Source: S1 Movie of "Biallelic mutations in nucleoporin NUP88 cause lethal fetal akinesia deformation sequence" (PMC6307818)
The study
The authors examine NUP88, a protein of the nuclear pore complex, in relation to fetal akinesia deformation sequence, a group of human disorders of reduced fetal movement. They use zebrafish carrying the nup88 sa2206 allele, a nonsense mutation giving a premature stop codon at amino acid 244, and test development and movement at several ages.

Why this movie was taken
It belongs to the behavioural tests and covers the earliest age tested. Zebrafish embryos start spontaneous muscle contractions at about 18 hours post fertilization (hpf); here embryos of 22–24 hpf were placed in the grooves of an agarose chamber and filmed without being touched. Three labelled panels, left to right: nup88+/+ (wild type), nup88+/- (heterozygous) and nup88-/- (homozygous mutant), with one embryo centred in each. Greyscale images with no fluorescent marker. Recorded for 2 min at 30 frames per second; no clock or scale bar is visible in the frames supplied. Coiling events were scored by hand.

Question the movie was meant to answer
How does spontaneous tail coiling at 22–24 hpf compare among the three genotypes?

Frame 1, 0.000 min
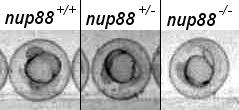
Each embryo is still inside its chorion, its trunk and tail wrapped around a yolk ball that feeds it, and at this age movement depends on a very simple circuit. In zebrafish generally, spinal interneurons and primary motor neurons coupled by gap junctions depolarize together in rhythmic bursts. The motor neurons release acetylcholine onto the myotomes of one side, and the tail bends. No brain input or touch is needed, and coiling is normally already slowing from its peak near 19 hpf, so quiet intervals of several seconds or more are expected even in wild type.

Nup88 sits on the cytoplasmic side of the nuclear pore and helps control transport between nucleus and cytoplasm. The test is whether losing it weakens this first motor output at the level of neurons, synapses or muscle. Maternally supplied Nup88 could still be masking the loss.

All three embryos have formed a body around an intact yolk, so the mutant shows no gross failure of early development at this resolution. In the mutant, a slender process, probably the tail, stands partly clear of the yolk, while the other two bodies lie closer to it. One still frame cannot distinguish a contraction from a resting posture, so coiling cannot yet be compared.

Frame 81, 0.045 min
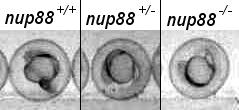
The homozygous mutant fires first. Within about a second its tail sweeps across the top of the yolk toward the head, and it uncoils almost to its starting posture over roughly the next second. The spinal circuit, neuromuscular transmission and myotomes therefore work well enough without zygotic full-length Nup88 to produce a coil, possibly helped by maternal product. The slender process noted earlier is confirmed as the tail, and that posture was close to rest.

The wild type shifts only slightly until about 1.8 s, then contracts hard. In under half a second the trunk tightens and presses on the yolk, and by the current frame the tail is bunched and bent away from it. This fits a synchronous motor neuron burst recruiting myotomes along one side, and relaxation has not yet been seen.

The heterozygote makes no clear coil; its tail only eases slightly away from the yolk. Under three seconds of silence is probably a normal pause, so rates cannot yet be ranked.

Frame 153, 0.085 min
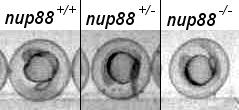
The heterozygote now produces its first clear coil. It stays quiet until about 4.7 s, then within 0.4 s its tail folds into a dense band along the yolk's edge, so its earlier silence was a pause, not an inability to contract. All three genotypes can therefore drive the muscle.

The wild type completes its cycle: the tail stays bunched to about 3.1 s, is opening by 3.5 s, and rests from about 3.9 s. Its motor neuron burst has presumably ended, letting the myotomes relax.

The mutant coils again, about 2 s after its first coil began. Its tail tightens by about 3.1 s, bunches against the yolk at 3.5 s, and is back near rest by 4.3 s. At about 5 s the tail darkens and draws in along the yolk once more, which looks like the start of a third coil. Its circuit and muscle can thus repeat a full contraction quickly. Closely spaced coils often alternate sides in zebrafish, but side cannot be judged here. Five seconds shows no mutant deficit, but is too short to compare rates.

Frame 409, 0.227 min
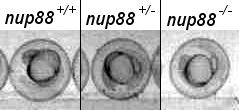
The mutant's motor circuit completes a third coil in about five seconds, then falls silent. At 5.2 to 5.6 s its tail is a dense, straight band pressed against the yolk with the tip reaching toward the chorion, and by about 6.2 s it is back at rest. Three contractions and releases in quick succession show that motor neurons, synapses and myotomes recover fast without zygotic full-length Nup88. The silence that follows, more than 7 s by the current frame, probably reflects the circuit's irregular pausing rather than failing muscle.

The heterozygote finishes the coil it had begun: its tail folds outward by about 5.6 s, is loosening at 6.2 s and then lies as a loop beside the yolk, where it stays quiet.

The wild type rests with its tail as a loop to about 13.2 s, then fires again. By 13.6 s the tail has been drawn in close to the yolk and the trunk and yolk have shifted, which fits a fresh motor neuron burst shortening the myotomes. That is roughly 11 s after its first coil. So far the mutant has coiled more often than either sibling, but in under 14 s this says little about rate.

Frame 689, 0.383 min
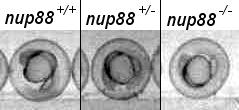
The wild-type motor circuit fires a second burst only about 2 s after the last began. The first moves the whole body: the tail is swept in under the yolk at 13.6 s, and reappears as a loop by about 14.5 s. In the second, from 15.5 s, the tail is bunched into a dense, folded mass bent out toward the chorion by 15.8 s, and it relaxes slowly until about 17.4 s. Wild type can therefore also produce closely spaced coils, so the mutant's early run was not in itself abnormal. The two coils look quite different, as expected if bursts on opposite sides of the cord bend the tail toward and away from the viewer, though the side cannot be read here.

The heterozygote stays at rest throughout, as it has since its first coil.

The mutant breaks a silence of nearly 17 s. Between about 21.5 and 22.4 s its yolk and trunk shift while the tail sweeps toward the head and returns, much like its first coil. This is a milder contraction than the folded ones, but a fast, reversible whole-tail movement fits a motor neuron burst better than drift. The long pause therefore came from circuit timing and not from loss of excitability.

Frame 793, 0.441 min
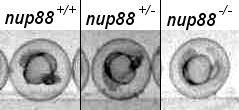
All three embryos fire a strong burst within about two seconds. Each has its own spinal pacemaker, so the clustering is probably chance. The mutant's motor neurons recruit the myotomes first, from about 24.1 s: its tail is bunched and bent away from the yolk by 24.7 s, is opening at 25.3 s, and is nearly relaxed by 25.9 s. This comes only about 2.6 s after its milder coil began, so the two form a pair, the second much more tightly folded. The difference in form could reflect recruitment of more myotomes or firing of the opposite side.

The heterozygote contracts next, its tail packed along the yolk at 25.3 s, folded outward by 25.9 s and still bunched now. The wild type rests until about 26 s, then draws its tail into a dense knot by 26.5 s.

The heterozygote breaks a silence of about 20 s and the wild type one of about 10 s, so long pauses occur with at least one normal copy of nup88. The mutant's own pause was of similar length, and its coil is strong and quick to relax. Single embryos and irregular intervals still do not allow a ranking of rates.

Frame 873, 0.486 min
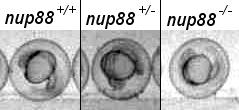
The heterozygote's motor circuit fires a second burst only about 3.6 s after its last began. Its tail eases from the outward fold by about 27.4 s and then stays almost still, dense against the yolk, until 28.7 s. By about 29 s the trunk and tail have been thrown into a new position and the yolk is displaced and widened. A whole-body shift within half a second fits a strong myotome contraction rather than passive uncoiling. It looks so different from the preceding fold that it may come from the opposite side of the cord, but the side cannot be read.

The wild type relaxes: its tail knot swings outward by 27.4 s, loosens by 27.8 s and is a slender loop from 28.2 s. Release thus takes well over a second, whereas the contraction took about half a second, as expected when the motor burst ends and muscle lengthens passively.

The mutant stays at rest after its recent pair of coils. All three embryos have now shown closely spaced coils, and a mutant pause of about 3 s is unremarkable.

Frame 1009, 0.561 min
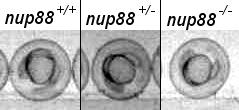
The wild-type motor circuit fires a second burst about 3.4 s after its last began. Its tail is a relaxed loop at 29.2 s, but by 29.9 s the trunk has shifted, the yolk is displaced and lengthened, and the tail is swept beneath it. Such a fast whole-body change fits active myotome shortening. By 30.7 s the embryo has settled into a new posture, which it holds to about 33.4 s. At 33.6 s the trunk starts to shift and the tail moves in along the yolk, probably the start of another burst.

The heterozygote's body returns toward the yolk by about 30 s and is nearly still from 30.7 s. This brief displacement and recovery supports the second contraction inferred earlier. As in the wild type, a tight tail fold was followed within 4 s by a coil that rolls the whole body, a sequence that would fit one side of the cord firing after the other.

The mutant's circuit stays silent, now for about 9 s since its last coil. That is shorter than its earlier pause of nearly 17 s, which ended in a pair of coils, so it does not show weakening. At about five coils each, wild type and mutant are so far equally active, and the heterozygote less so.

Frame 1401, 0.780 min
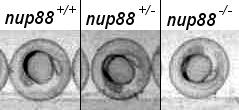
The mutant's motor circuit fires a close pair of bursts, ending a silence of about 12 s. From about 36.0 to 36.7 s the trunk rolls, the yolk shifts and the tail swings outward and back. From 38.2 s the tail tightens into a dense band, folds toward the chorion by 38.7 s and has loosened by about 39.3 s, leaving head and tail turned a little around the inside of the chorion. A milder roll followed about 2 s later by a strong fold repeats the pattern of its coils at 21.5 and 24.1 s, which would fit the two sides of the cord firing in turn.

The wild type completes the movement that began at 33.6 s: its trunk rolls and the tail sweeps past the yolk, then all is still by about 34.5 s. This is probably a weak burst, because the change is fast but the tail never folds tightly. It then rests until 42.6 s, when it contracts strongly. The tail is a dense knot pressed out against the chorion at about 43 s and a slender loop again by 44 s.

The heterozygote stays silent, now for about 18 s, similar to its first long pause. Coiling continues in the mutant at a pace like wild type.

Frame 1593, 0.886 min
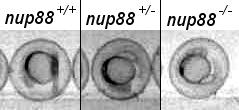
All three motor circuits fire again, each at its own time. The heterozygote goes first, ending about 18 s of silence. Its tail is a dense knot folded out from the yolk toward the chorion by about 47.1 s, and loosens from 47.9 s. At about 49.4 s it fires again: the trunk and yolk shift abruptly and the tail is thrown outward, then settles by 50.5 s. This second movement is as fast as the first, so it is an active contraction and not the body rolling as muscle relaxes. A fold followed within 4 s by a whole-body roll is the same sequence as its previous pair, which again suggests alternating sides.

The mutant contracts from about 50.8 s: its trunk is displaced, the yolk shifts and the tail bunches at the yolk's edge, and it is nearly relaxed by 52.1 s. This coil comes roughly 12 to 13 s after its last and still shows rapid contraction and release, so neuromuscular output is not visibly fading with repetition.

The wild type stays still to about 52.9 s; by 53.2 s its tail is a dense band pressed along the yolk, so its myotomes have just shortened, about 10 s after its previous coil. Recurrent activity in all three embryos gives no clear sign of a mutant deficit so far.

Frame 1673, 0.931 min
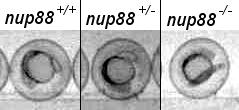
The mutant's motor circuit enters a run of closely spaced bursts. Its tail is relaxed at 53.2 s, but by 53.6 s the trunk and tail have folded into a dense mass against the yolk. The tail swings outward at 54.1 s, opens by 54.5 s and rests by 55.0 s. By 55.9 s it contracts again, drawn into a dense, straight band that flattens the yolk's flank, with its tip reaching toward the chorion. With the coil at 51.1 s, that makes three contractions in about five seconds, so motor neurons, synapses and myotomes recover quickly between bursts. The different shape of the last coil may mean the opposite side fired, or an earlier phase of bending.

The wild type completes its coil on a similar schedule: pressed band, outward fold at 53.6 s, slender loop by about 54.5 s. Its trunk shifts slightly at 55.9 s, possibly a new burst beginning. The heterozygote stays quiet. The mutant is the most active here, again arguing against an obvious deficit, though one embryo cannot settle it.

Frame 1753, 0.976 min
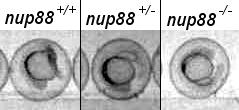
The wild-type motor circuit fires twice more, so that it too produces three coils in about five seconds. The shift that began at 55.8 s develops into a whole-body contraction: by 56.1 to 56.3 s the trunk has rolled, the yolk is widened and the tail is drawn in against it, and movement ends by about 56.8 s. After about 1.2 s of rest the tail tightens again, and by 58.6 s it is a dense band flattening the yolk's flank, as expected if many myotomes on one side shorten together. The sequence of fold, roll and fold would fit bursts alternating between the two sides of the cord, although the side itself cannot be read.

The mutant finishes its third closely spaced coil: the straight band folds outward at 56.3 s and the tail is a relaxed loop by 56.8 s, then stays at rest. Fast release after three contractions shows no visible fatigue. The mutant's run of three is now matched by wild type at almost the same spacing, so neither looks abnormal.

The heterozygote remains silent, roughly 9 s after its last coil, well within its earlier pauses.

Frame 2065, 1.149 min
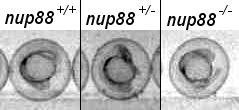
All three motor circuits rest for most of this interval and then fire within about a second of each other. The wild type goes first. It had relaxed by about 59.5 s, its tail again a slender loop, and stays still until 67.4 s; then its trunk rolls, the yolk widens and the tail is pulled to the yolk's edge, and the movement is over by about 68.2 s. This is a whole-body coil like its earlier rolls, about 9 s after its last coil, and the turned posture seen now is what it leaves behind.

The heterozygote's tail lies open along the yolk to about 68.4 s, then is a dense knot folded toward the chorion by 68.9 s, so its myotomes have shortened strongly. This ends about 19 s of silence, close to its earlier long pauses of 18 to 20 s, which suggests a slow rhythm in this embryo rather than weak muscle.

The mutant also rests until about 68.4 s, then shows a rolled trunk, a flattened yolk flank and a drawn-in tail. It is contracting, about 13 s after its last coil, so its earlier run did not leave the circuit silent. The near-coincidence is probably chance again, since each embryo has its own pacemaker.

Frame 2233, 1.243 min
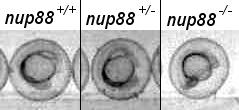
The mutant's motor circuit completes one burst and fires another about 5 s later. Its displaced trunk and drawn-in tail at 68.9 s have settled by 69.9 s, with the tail a faint relaxed loop beneath the yolk until 73.6 s. This brief, reversible displacement supports the contraction inferred earlier. By about 74.2 s the tail is a dense band across the yolk, and by 74.6 s it is bent out toward the chorion, so many myotomes have shortened within a second, again with no visible loss of strength.

The heterozygote's tail knot has opened by 69.9 s and rests to about 73 s. Then its trunk rolls, the yolk shifts and the tail is drawn along it; by 74.4 s the movement has ended. This is a second burst, about 5 s after the first and again a whole-body roll after a tight fold. Its long silences thus alternate with pairs of coils of two distinct forms, as expected if both sides of the cord fire in turn.

The wild type stays still, about 7 s after its last whole-body coil. That is well within its earlier pauses.

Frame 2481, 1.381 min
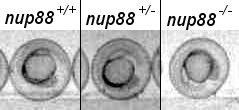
The mutant's motor circuit fires two more bursts. Its tail has released by 76.0 s and rests to about 78.3 s. At 78.7 s it is a dense mass flattening the yolk, so the myotomes have shortened strongly, and by 80.1 s it is loosening outward. At about 81.3 s, less than 3 s after that coil began, the trunk and head swing round within 0.4 s and the yolk changes outline, with the largest movement of this run. That is too abrupt for the body resettling as muscle relaxes, so it is probably another contraction, perhaps of the opposite side. The tail is slender again by 82.9 s, though the body keeps its turned posture. Repeated strong contraction with quick release still shows no visible fatigue.

The wild type makes a clear coil from about 76.1 s, roughly 9 s after its last. Its tail becomes a dense band across the yolk by 76.4 s, folds out toward the chorion by 76.8 s and is open by 77.4 s, with trunk and yolk turned.

The heterozygote makes only a small shift near 76.4 s, probably resettling, and stays quiet as after its earlier pairs. The mutant is the most active here, but irregular bursting in single embryos cannot establish a genotype difference.

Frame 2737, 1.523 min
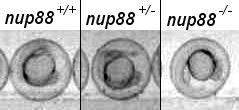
The heterozygote's motor circuit fires another pair of bursts, about 6 s apart. Its tail rests to about 84.6 s, is a dense band across the yolk at 85 s and a knot folded toward the chorion by 85.4 s, and has released by about 86 s. It is still until 90.8 s, when the trunk rolls, the yolk widens and the tail is drawn into a fainter band beside it. Fold first and roll second is the same order as in its earlier pairs, so the two forms probably come from opposite sides of the cord firing in turn.

The wild type also contracts. It is still to about 88.2 s, then its trunk rolls and tightens enough to dent the yolk's flank; by 88.9 s the tail is drawn up into a short fold, and movement ends by 89.4 s with the tail left as a loop. This comes about 12 s after its last coil, one of its longer pauses.

The mutant makes no coil. Its trunk and yolk only turn slowly, which fits passive resettling better than muscle shortening. About 10 s after its last coil, this silence is within its earlier range and is not evidence of failing motor output.

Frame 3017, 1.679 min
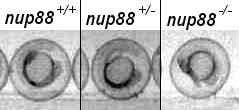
The mutant's motor circuit ends a silence of about 17 s with two bursts. From about 98.1 s the tail draws in against the yolk and its tip is thrown out past the head, and by 99 s it is nearly at rest. At about 100.3 s a stronger contraction begins, and by 100.7 s the tail is a dense mass bent out toward the chorion, so many myotomes have shortened. A milder coil followed about 2 s later by a strong fold is a pattern this embryo has shown several times. The pause matches its first long gap and is shorter than the heterozygote's 20 s, so it reflects timing of circuit bursts rather than fading neuromuscular output.

The wild type also fires a pair, under 2 s apart, about 7 s after its last coil. At 95.2 to 95.6 s its tail is bunched into a short fold toward the chorion, and loosens. From about 97 s the tail is thrown outward and then swept along the yolk, and trunk and tail have turned by 97.7 s. The embryo then keeps this new posture.

The heterozygote has settled from its second burst by about 92.2 s and stays quiet. Such irregular pauses in all three still give no clear sign of a mutant deficit.

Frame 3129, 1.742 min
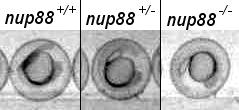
The mutant's motor circuit adds another burst, making three coils in about four seconds. Its tail is still folded hard toward the chorion at 101.4 s, but has released into a faint loop by 101.7 s. At about 102.4 s it is a dense, straight band along the yolk with its tip reaching past it, and by 103 s it is back at rest. This contraction and release fit within about a second, so motor neurons, synapses and myotomes recover almost at once, even after the long silence that preceded the run. The second coil is less tightly folded, which could mean a weaker burst, earlier termination or the opposite side firing.

The wild type rests to about 104.2 s. By 104.5 s its tail is a dense band flattening the yolk's flank, so its myotomes have just shortened, about 7 s after its last coil.

The heterozygote stays quiet until the very end, about 13 s after its last coil, when its tail base darkens slightly against the yolk, possibly the start of a contraction. The mutant's run again argues against an obvious deficit at this age.

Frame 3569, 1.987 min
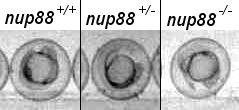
The heterozygote's motor circuit fires another pair of coils, so it has not fallen silent. Its tail is a dense band across the yolk at about 104.7 s, folds outward and is open again by 105.6 s. At about 110.2 s the trunk rolls, the yolk widens and the tail is drawn into a fainter band, settling by 111.3 s. This is the fifth time a tight fold has been followed within about 2.5 to 6 s by a whole-body roll. Pairs have begun every 16 to 22 s, which suggests a slow excitability cycle with the two sides of the cord probably firing in turn.

The wild type finishes its coil by about 105.5 s, then rolls and turns in a second burst from 106.7 s. It rests until a slow, weak movement near 115 s, and from 117.4 s contracts strongly, the tail becoming a dense mass pressed against the yolk as the body turns. By 118.3 s movement has stopped in a new posture.

The mutant rests for nearly 17 s, as long as its earlier pauses, then moves from about 118.8 s. At 119.2 s the trunk is displaced, the yolk has shifted and the tail is drawn in beside it, so it is contracting or just beginning to release. The mutant thus coils recurrently to the end with no obvious deficit, perhaps helped by maternal Nup88; subtle differences in rate need scored groups of embryos.

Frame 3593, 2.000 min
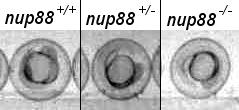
The mutant's myotomes are relaxing at the end of a burst, which settles the earlier doubt: by 119.2 s the embryo was already letting go of its coil. The bent mass beside the yolk and its projecting process have largely gone by 119.5 s. From 119.6 s the tail is a faint, slender loop, with the trunk dark again along the yolk's opposite side. Visible release takes under half a second, and the whole coil about a second, probably because the motor neuron burst stopped and elastic tissue recoiled, so muscle relaxation shows no obvious slowing.

The wild type holds its posture almost unchanged, as it has since its coil ended near 118.3 s. Stillness for over a second fits rest better than sustained contraction, with the body left turned in the chorion. The heterozygote is also at rest, about 10 s after its last coil, well within its usual pauses.

The recording thus ends with recurrent, quickly reversible coiling in the mutant and no obvious motor deficit at this age. That does not exclude later defects, since maternal Nup88 may still be contributing.

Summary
At 22–24 hpf, spinal interneurons and motor neurons coupled by gap junctions are known to burst together without brain or touch input [PMC8492062]. The motor neurons release acetylcholine, myotomes shorten and the tail coils, then relaxes when the burst ends. Contraction took about half a second or less, and a whole coil about 1 to 2 s in every genotype (mean about 1.2 to 1.4 s). All three embryos coiled in irregular, clustered episodes. Wild type coiled at about 2, 13, 15.5, 26, 29.5, 42.5, 53, 56, 58, 67.5, 76, 88, 95, 97, 104, 107 and 117 s, with weaker movements near 34 and 115 s. The heterozygote coiled at about 5, 25, 29, 47, 49, 68.5, 73, 85, 91, 104 and 110 s. The mutant coiled at about 0.5, 2.5, 5, 21.5, 24, 36, 38, 51, 53, 55.5, 68.5, 74, 78.5, 81, 98, 100, 102 and 119 s, some of them milder sweeps or rolls. The mutant's contractions stayed fast and reversible to the end.

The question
The movie answers partly: spontaneous coiling is similar in mutant and wild type, with no visible deficit. I count 17 clear coils in wild type (19 with two weak ones), 11 in the heterozygote and 18 in the mutant, or roughly 9, 5.5 and 9 per minute. The longest silences were about 13, 20 and 17 s. At 0.441 min, wild type and heterozygote are bunched while the mutant is relaxing from its own coil; at 0.931 min, the mutant contracts for the third time in five seconds, and wild type does the same between 53 and 58 s. The heterozygote's lower count is not good evidence of a gene effect, because each genotype is one embryo with irregular intervals, a difference of this size could arise by chance, and the homozygous mutant does not share it. Subtle rate differences, and defects at later ages, remain open.

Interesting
First, coils come in clusters. Episodes in the heterozygote began every 16–22 s throughout; the mutant's were mostly 14–21 s apart, with a longer run between 68 and 82 s. Wild type was less regular and more frequent. A slow excitability cycle in the spinal circuit could explain this. Confidence is moderate for the heterozygote and low otherwise; calcium imaging of motor neurons, with interval statistics across many embryos, would test it.

Second, coils take two forms: a tight tail fold, and a roll that shifts trunk and yolk. In the heterozygote all five pairs ran fold then roll, 2.5 to 6 s apart; the mutant often showed a milder sweep or roll followed about 2 to 2.5 s later by a fold. The two forms could be bursts on opposite sides, seen from one fixed view. These pairs are slower than the double coils known from about 24 hpf, which bend once to each side within about 1 s [PMC8492062]. The forms and order are fairly certain, the side a guess. Dorsal high-speed imaging of dechorionated embryos, or paired motor neuron recordings, would show it.

Third, the mutant contracted strongly without zygotic full-length Nup88. Maternal product may suffice, or this early circuit may not need Nup88. The contraction is certain, the cause a guess. Western blots at this age and maternal-zygotic mutants, made by germline replacement, would separate these.

